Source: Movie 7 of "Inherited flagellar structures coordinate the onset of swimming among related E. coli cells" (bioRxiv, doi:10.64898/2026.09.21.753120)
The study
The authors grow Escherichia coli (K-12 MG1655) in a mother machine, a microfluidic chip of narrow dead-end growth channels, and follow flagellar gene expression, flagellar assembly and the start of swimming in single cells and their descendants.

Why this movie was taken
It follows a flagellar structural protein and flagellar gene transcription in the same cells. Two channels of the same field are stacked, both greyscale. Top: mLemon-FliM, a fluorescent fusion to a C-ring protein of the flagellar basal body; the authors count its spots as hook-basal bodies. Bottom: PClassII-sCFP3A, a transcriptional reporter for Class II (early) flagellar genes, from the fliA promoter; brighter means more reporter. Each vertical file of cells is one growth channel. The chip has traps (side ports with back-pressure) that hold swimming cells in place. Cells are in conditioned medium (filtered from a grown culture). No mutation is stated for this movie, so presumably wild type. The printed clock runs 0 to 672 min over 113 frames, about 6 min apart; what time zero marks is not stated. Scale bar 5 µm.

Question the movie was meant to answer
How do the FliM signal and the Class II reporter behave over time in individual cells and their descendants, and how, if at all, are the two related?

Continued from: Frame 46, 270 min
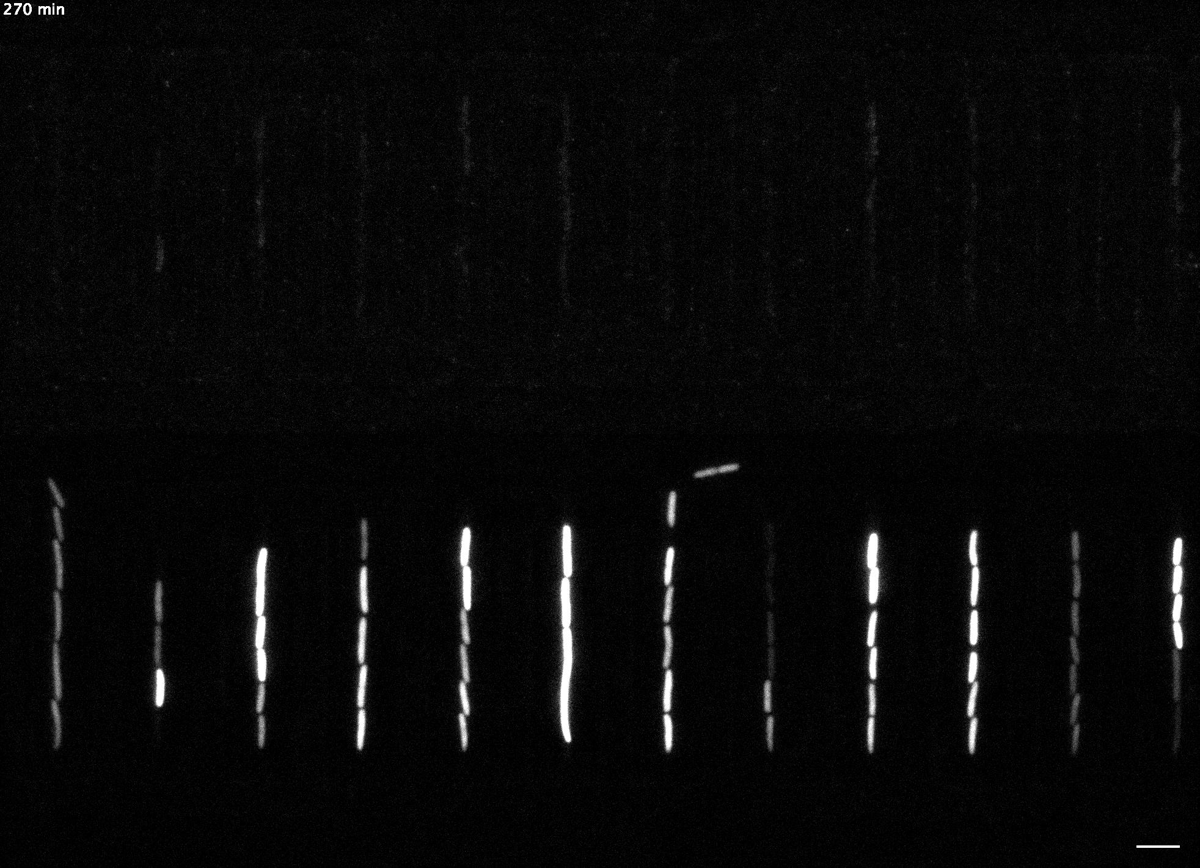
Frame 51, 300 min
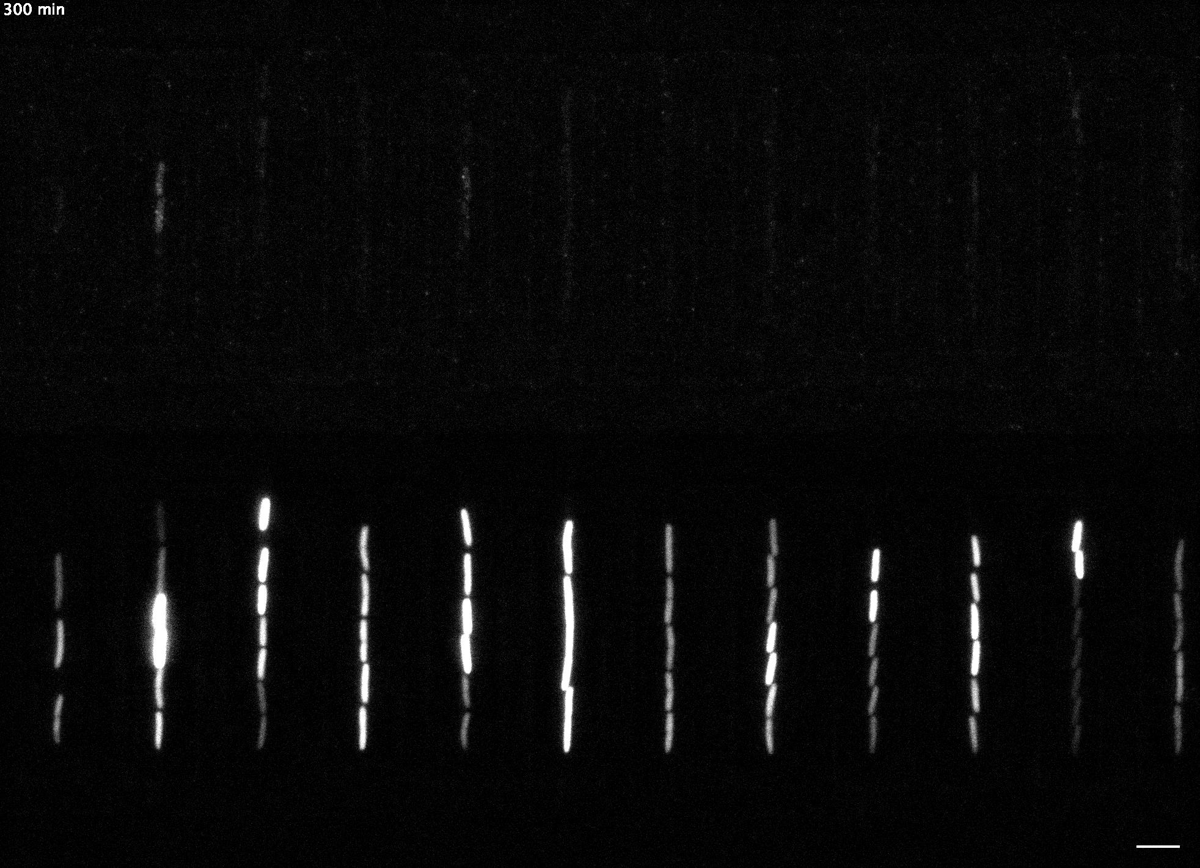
Two fresh Class II pulses now dominate, and FliM rises in both, again in discrete grains. In the once nearly dark file, the cell that brightened by 270 min grows and divides while its reporter climbs into a wide halo, so its promoter is still firing. Its FliM changes from an even fill at 270–276 min to separate specks from about 282–288 min, and both daughters carry them. Kin nearer the closed end also switch on. By 300 min this pair has the field's strongest FliM, with several specks that probably include C-rings.

Another file loses its bright open-end pair by 282 min, while a deeper cell that brightened around 276 min founds a new bright branch, with FliM detectable from 276 min and speckled by 300 min. A third activates one mid-file cell by 282–288 min with FliM already visible at 288 min, and its pair keeps faint FliM to 300 min, while relatives stay dim.

The far-end file's bright, FliM-positive branch leaves stepwise, and FliM goes with it. The long-saturated file still looks bright but its halo has narrowed, and it keeps only faint, even FliM. The constricted outside cell halves, then disappears by 282 min.

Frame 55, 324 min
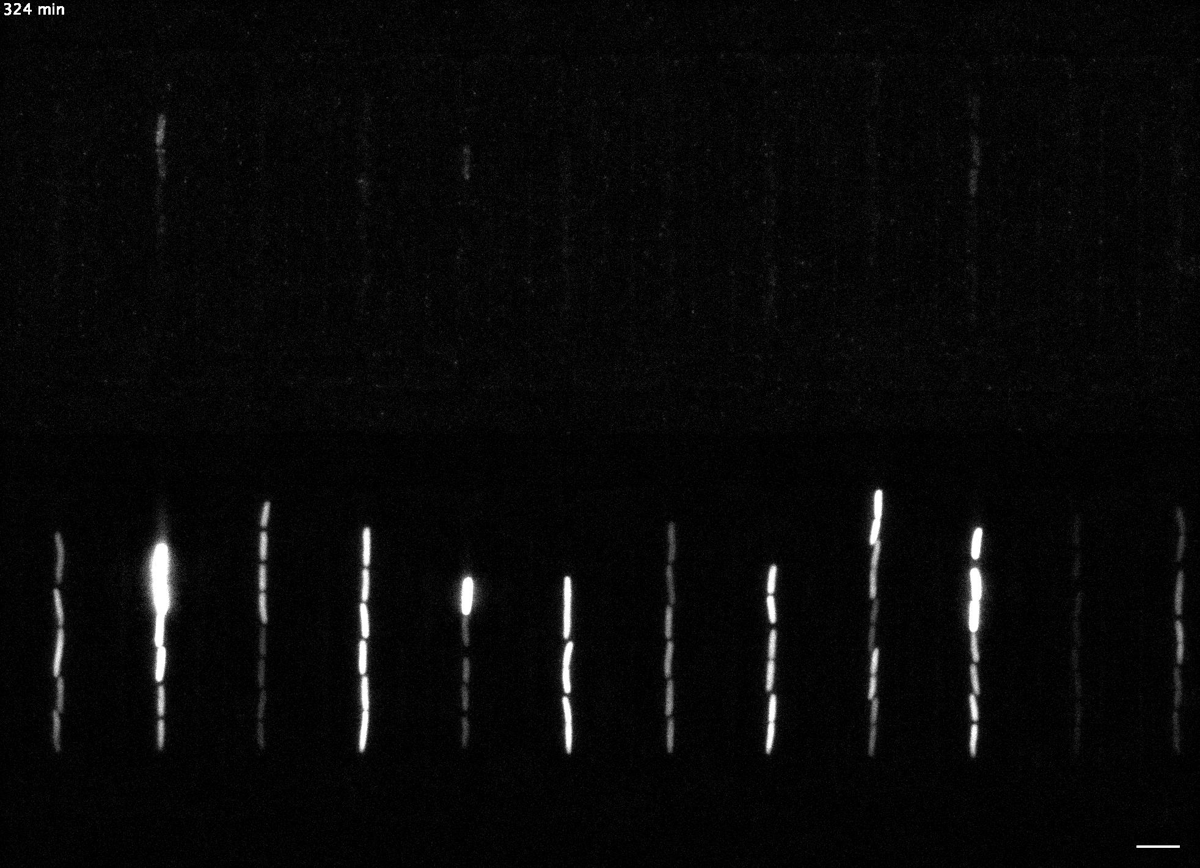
Class II-active branches are now being lost from the channels about as fast as new ones mature. In the speckled branch founded around 276 min, reporter climbs into a halo and FliM grains sharpen by 312 min, but by 318 min only one bright, FliM-positive cell remains in front of dim kin. The pair that arose from a single mid-file cell by 288 min likewise leaves between 306 and 312 min, and FliM with it, so its file is almost dark again. Losing several cells within 6 min exceeds growth pushing, so motility or flow probably contributes. A cell with modest reporter and little FliM swings out of another file at 312 min, lies constricted outside at 318 min and is gone by 324 min, so leaving does not itself indicate swimming.

The brightest branch keeps a wide halo and strong FliM in clear puncta after shedding a front cell by 324 min. Another pulse matures in a previously moderate file: its mid-file cells gain FliM by 300–306 min while reporter keeps rising to a halo, so FliM appears while the promoter is probably still firing. Dim closed-end kin elsewhere fade further, as dilution predicts.

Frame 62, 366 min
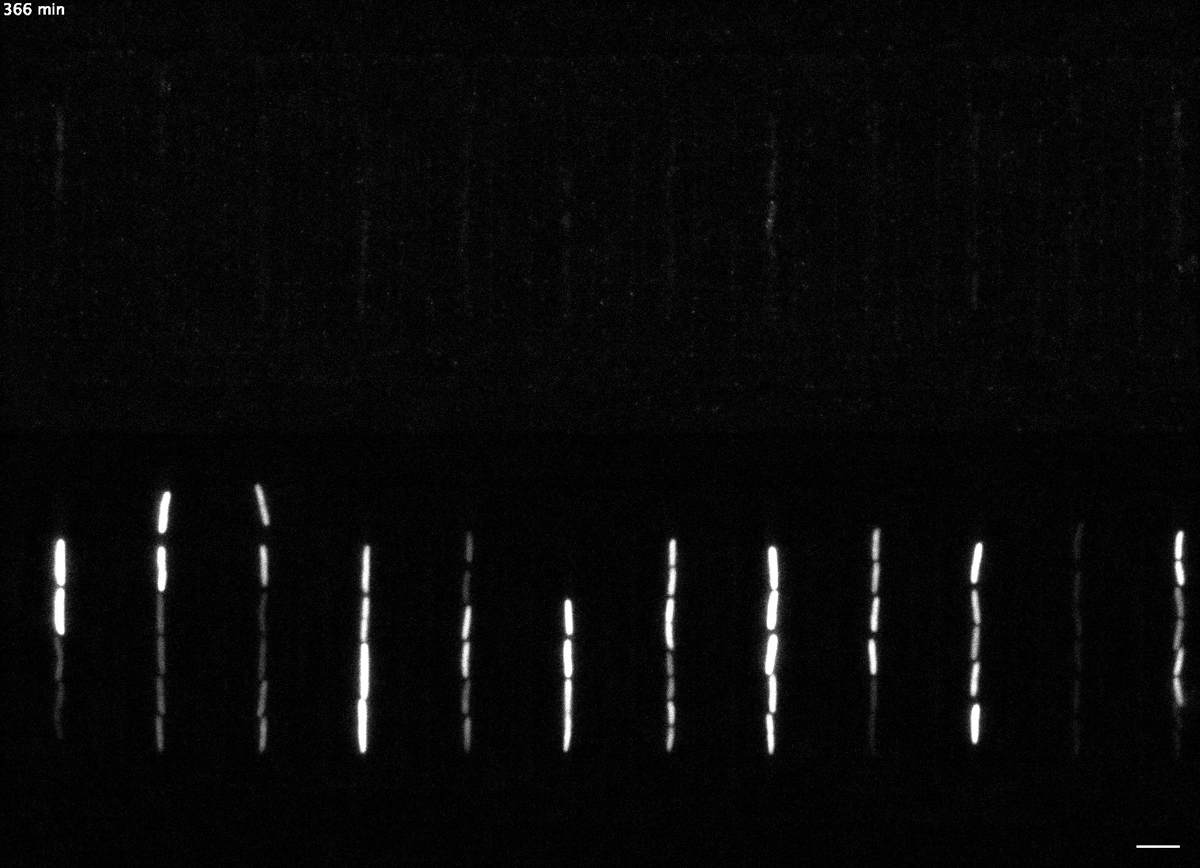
The three strongest Class II branches, all FliM-positive, leave their channels, and new pulses replace them. The brightest cell resolves into two heavily loaded cells with clearly speckled FliM at 330 min, so both apparent daughters carry the signal. Both are gone by 336 min, leaving kin with far less of either marker. A second speckled branch shrinks to one front cell at 336 min and is gone by 342 min; the lone bright cell ahead of dim kin leaves between 348 and 354 min. Losing the loaded pair within 6 min suggests motility or flow, but dimmer front cells also exit, so departure still does not prove swimming.

In a moderate file, one mid-file cell brightens by 348 min and forms a saturated pair by 360 min. FliM is visible there from about 354 min, while closed-end relatives dim. In another file, bright for tens of minutes with only faint FliM, one branch near the closed end gains a FliM patch at 354–360 min that breaks into grains by 366 min, as its reporter begins to climb above that of its kin. A new burst of synthesis followed by C-ring assembly would look like this.

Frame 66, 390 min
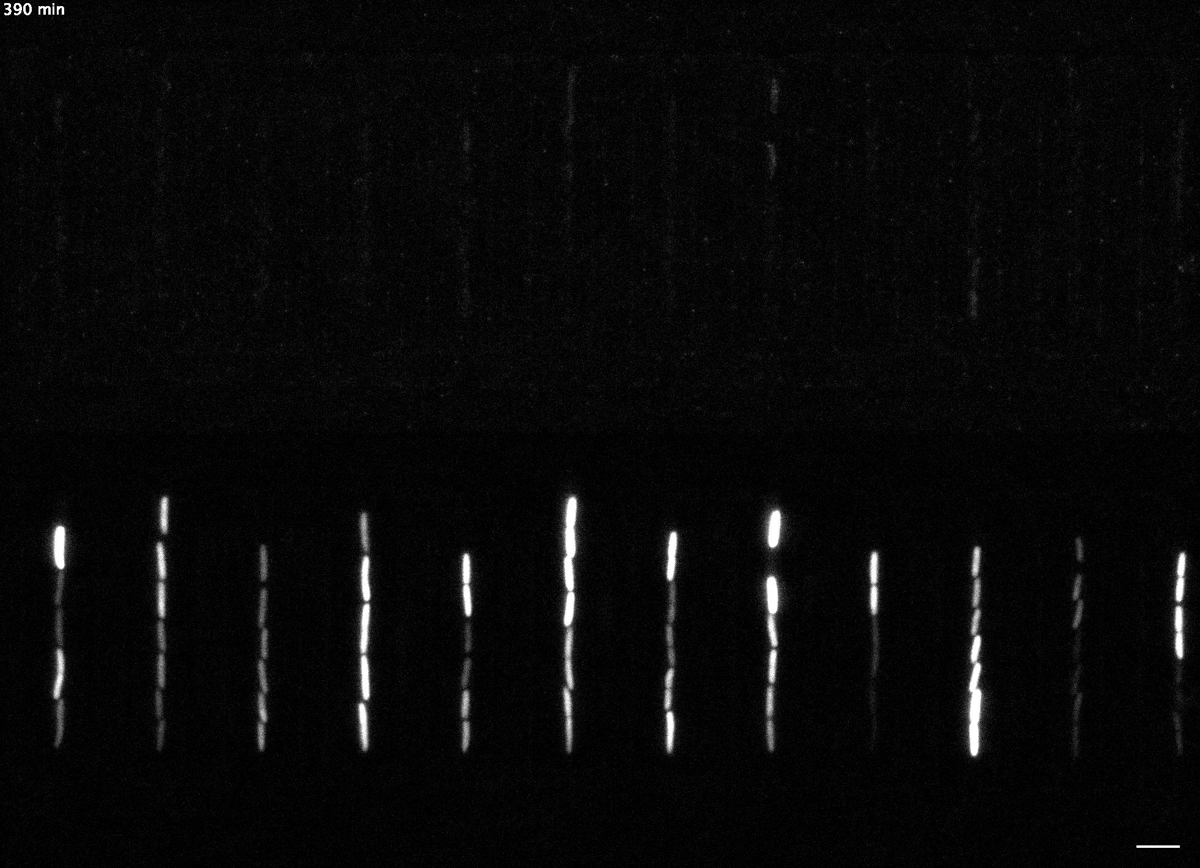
Two Class II-active branches are maturing while the most heavily loaded one breaks up. In one closed-end lineage, the founder's reporter stays saturated through growth and division into a pair, so its promoter is probably still firing. FliM, faint at first, is clear there by 378 min and grainy by 390 min, while kin ahead remain dimmer in both markers.

Another file roughly doubles its cell number and separates into two branches. The front cells' descendants keep saturated reporter and show distinct FliM by 384–390 min, whereas closed-end relatives dim, so kin sharing a file can continue or shut off.

In the previously grainiest file, reporter gains a wider halo in the front cells as closed-end kin fade. A gap opens between two FliM-positive cells by 390 min, suggesting one cell left; swimming is unproven. Two other files lose bright front cells by 378 min, one then regaining reporter in its remaining kin. Elsewhere, a single cell among dim relatives brightens by 390 min without clear FliM, perhaps an early pulse.

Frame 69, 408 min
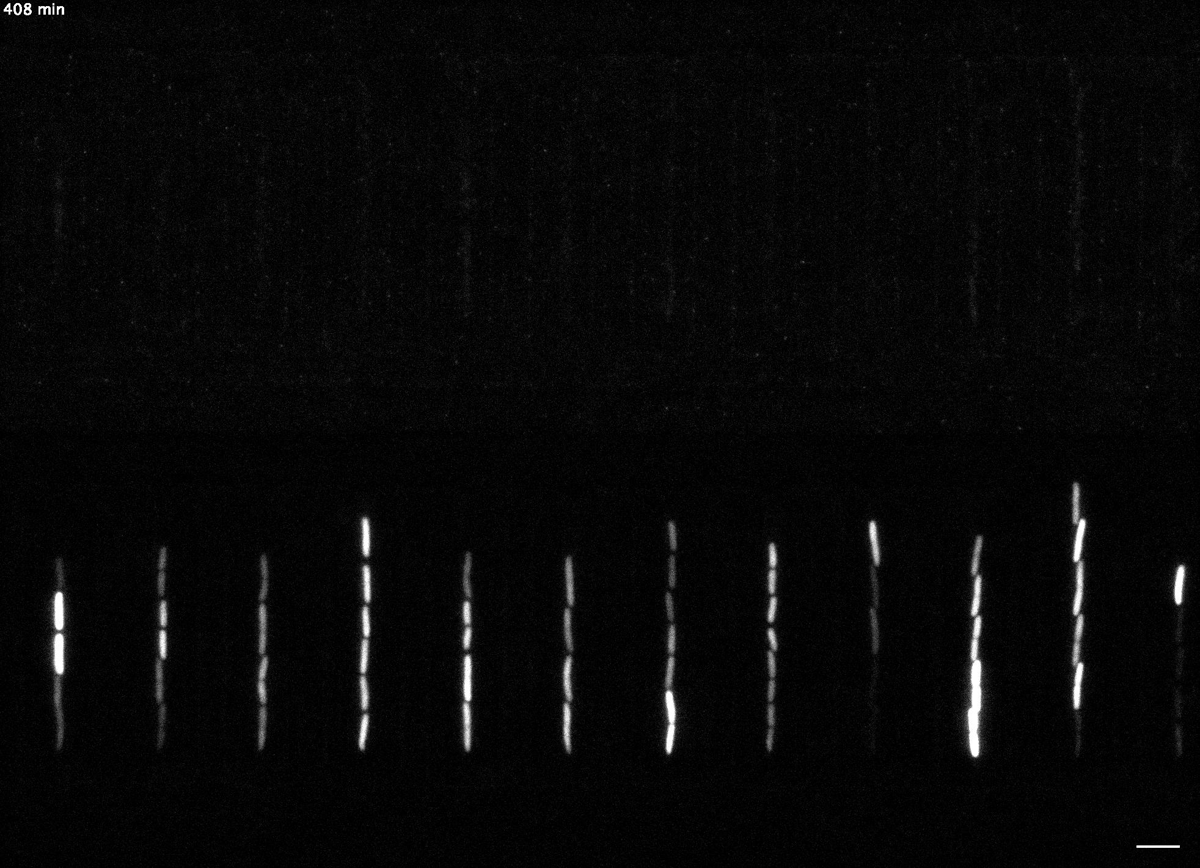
Class II promoters switch on almost together across most of one previously dim file: reporter rises in nearly every cell from 396 min and is bright by 408 min, while the closed-end cell stays dark. Such coordination among kin suggests a shared, perhaps inherited, upstream state such as FlhDC activity, though that is a guess. FliM is faint there by about 402 min and lines the file by 408 min, rising with the reporter and without a resolvable lag.

In another file, a mid-file cell becomes a saturated pair whose FliM is visible by 408 min, and two more lineages brighten near the closed end with faint FliM.

Strongly active front cells keep leaving. One file loses its four bright front cells stepwise between 390 and 408 min, and the brightest FliM-positive cell elongates before leaving after 402 min, taking the FliM signal with it. These losses exceed dilution, but swimming remains unproven. The haloed closed-end branch elsewhere stays saturated while its FliM becomes somewhat fainter and less grainy.

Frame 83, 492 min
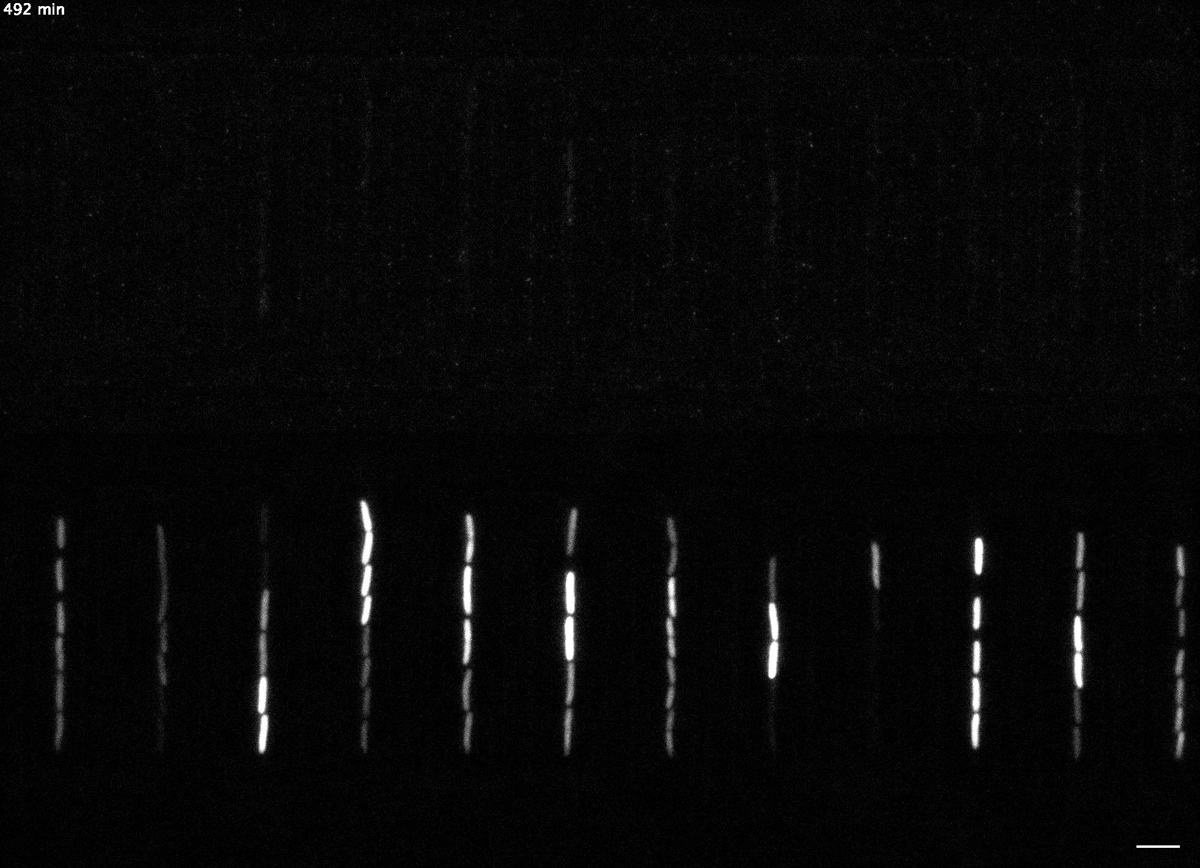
Class II promoters are pulsing in single branches that become matched, FliM-positive pairs. Four such pairs stand out by 492 min, probably sisters sharing one active mother's products, flanked by dimmer kin. In one file, closed-end cells are dim at 462 min, bright by 480 min with FliM still close to background, and FliM-positive by 492 min as the reporter roughly doubles again, so FliM becomes visible when expression is high enough. In another, reporter saturates in one cell by about 468 min, and its pair carries some of the clearest FliM by 486–492 min.

Older pulses end by loss or dilution. The haloed, FliM-positive pair that began as one mid-file cell and was saturated by 408 min moves to the mouth and is gone by 444 min, leaving moderate kin that stay so. The long-saturated closed-end branch still looks bright, but its halo shrinks about fourfold between 408 and 492 min while its FliM fades about threefold. Its reporter was therefore falling beneath the display limit, and both products were probably being diluted together after synthesis slowed.

A reporter-positive cell lies across one channel mouth at 420 min, probably that file's bright front cell, and is gone by 426 min. Swimming is still not established, and strong FliM puncta have become rare.

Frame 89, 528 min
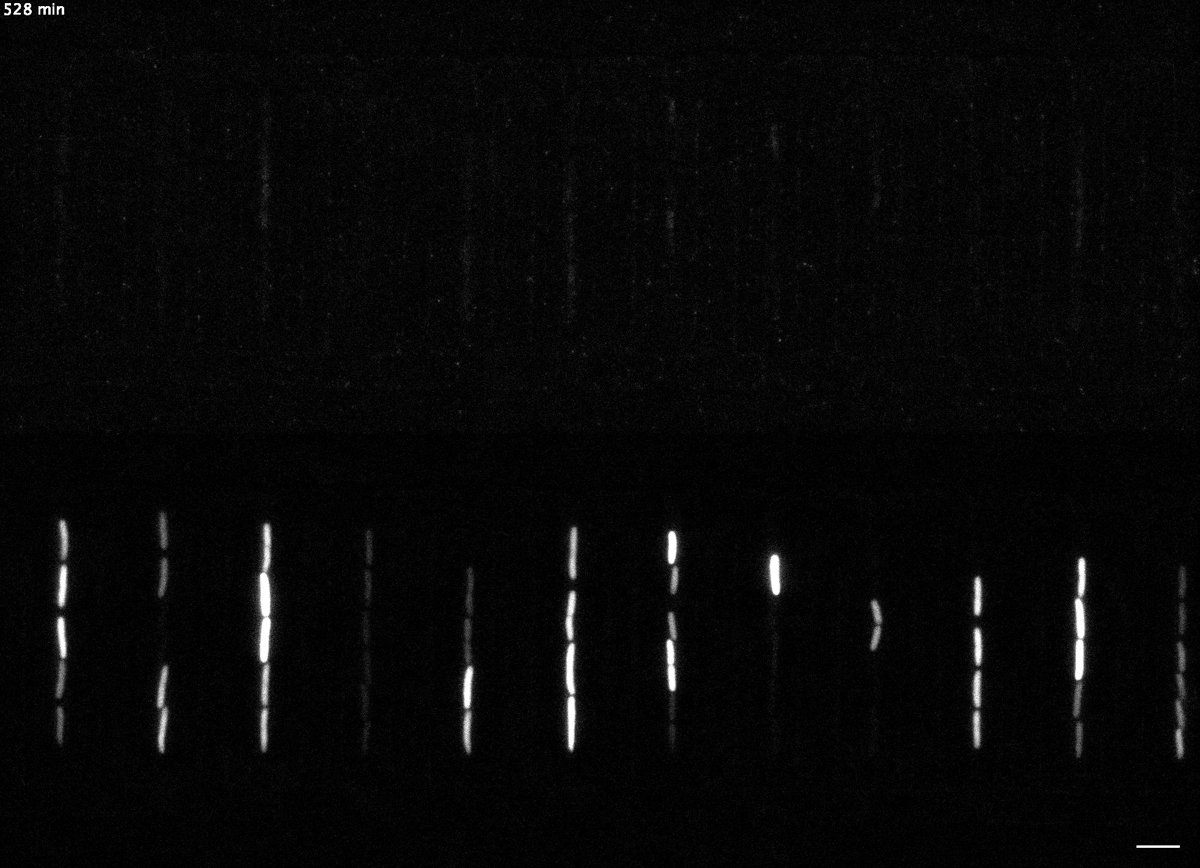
Class II promoters are switching on in a new set of branches while most of the matched pairs seen at 492 min move out. Closed-end pairs in three files brighten between about 510 and 528 min. In one, a pair rises from near darkness with no clear FliM; in the other two, FliM is already faint to clear. Further along another file, a mid-file pair saturates by 528 min with clear FliM. In the nearly dark file, a faint cell at 522 min becomes a moderately bright pair by 528 min with traces of FliM, so activation can register within one or two frames.

One older pulse persists: its descendants advance from the closed end still saturated, with the brightest pair haloed, and FliM runs along much of the branch, so synthesis probably continues. Elsewhere, one file loses four bright front cells between 492 and 516 min, and another loses a pair between 504 and 510 min, each leaving dimmer kin. A third is down to one intense, FliM-positive cell. Growth probably contributes to these losses; swimming is unproven. The closed-end branch that was saturated for so long continues its decline and now drops visibly below the display limit, with FliM near background, consistent with dilution of both products.

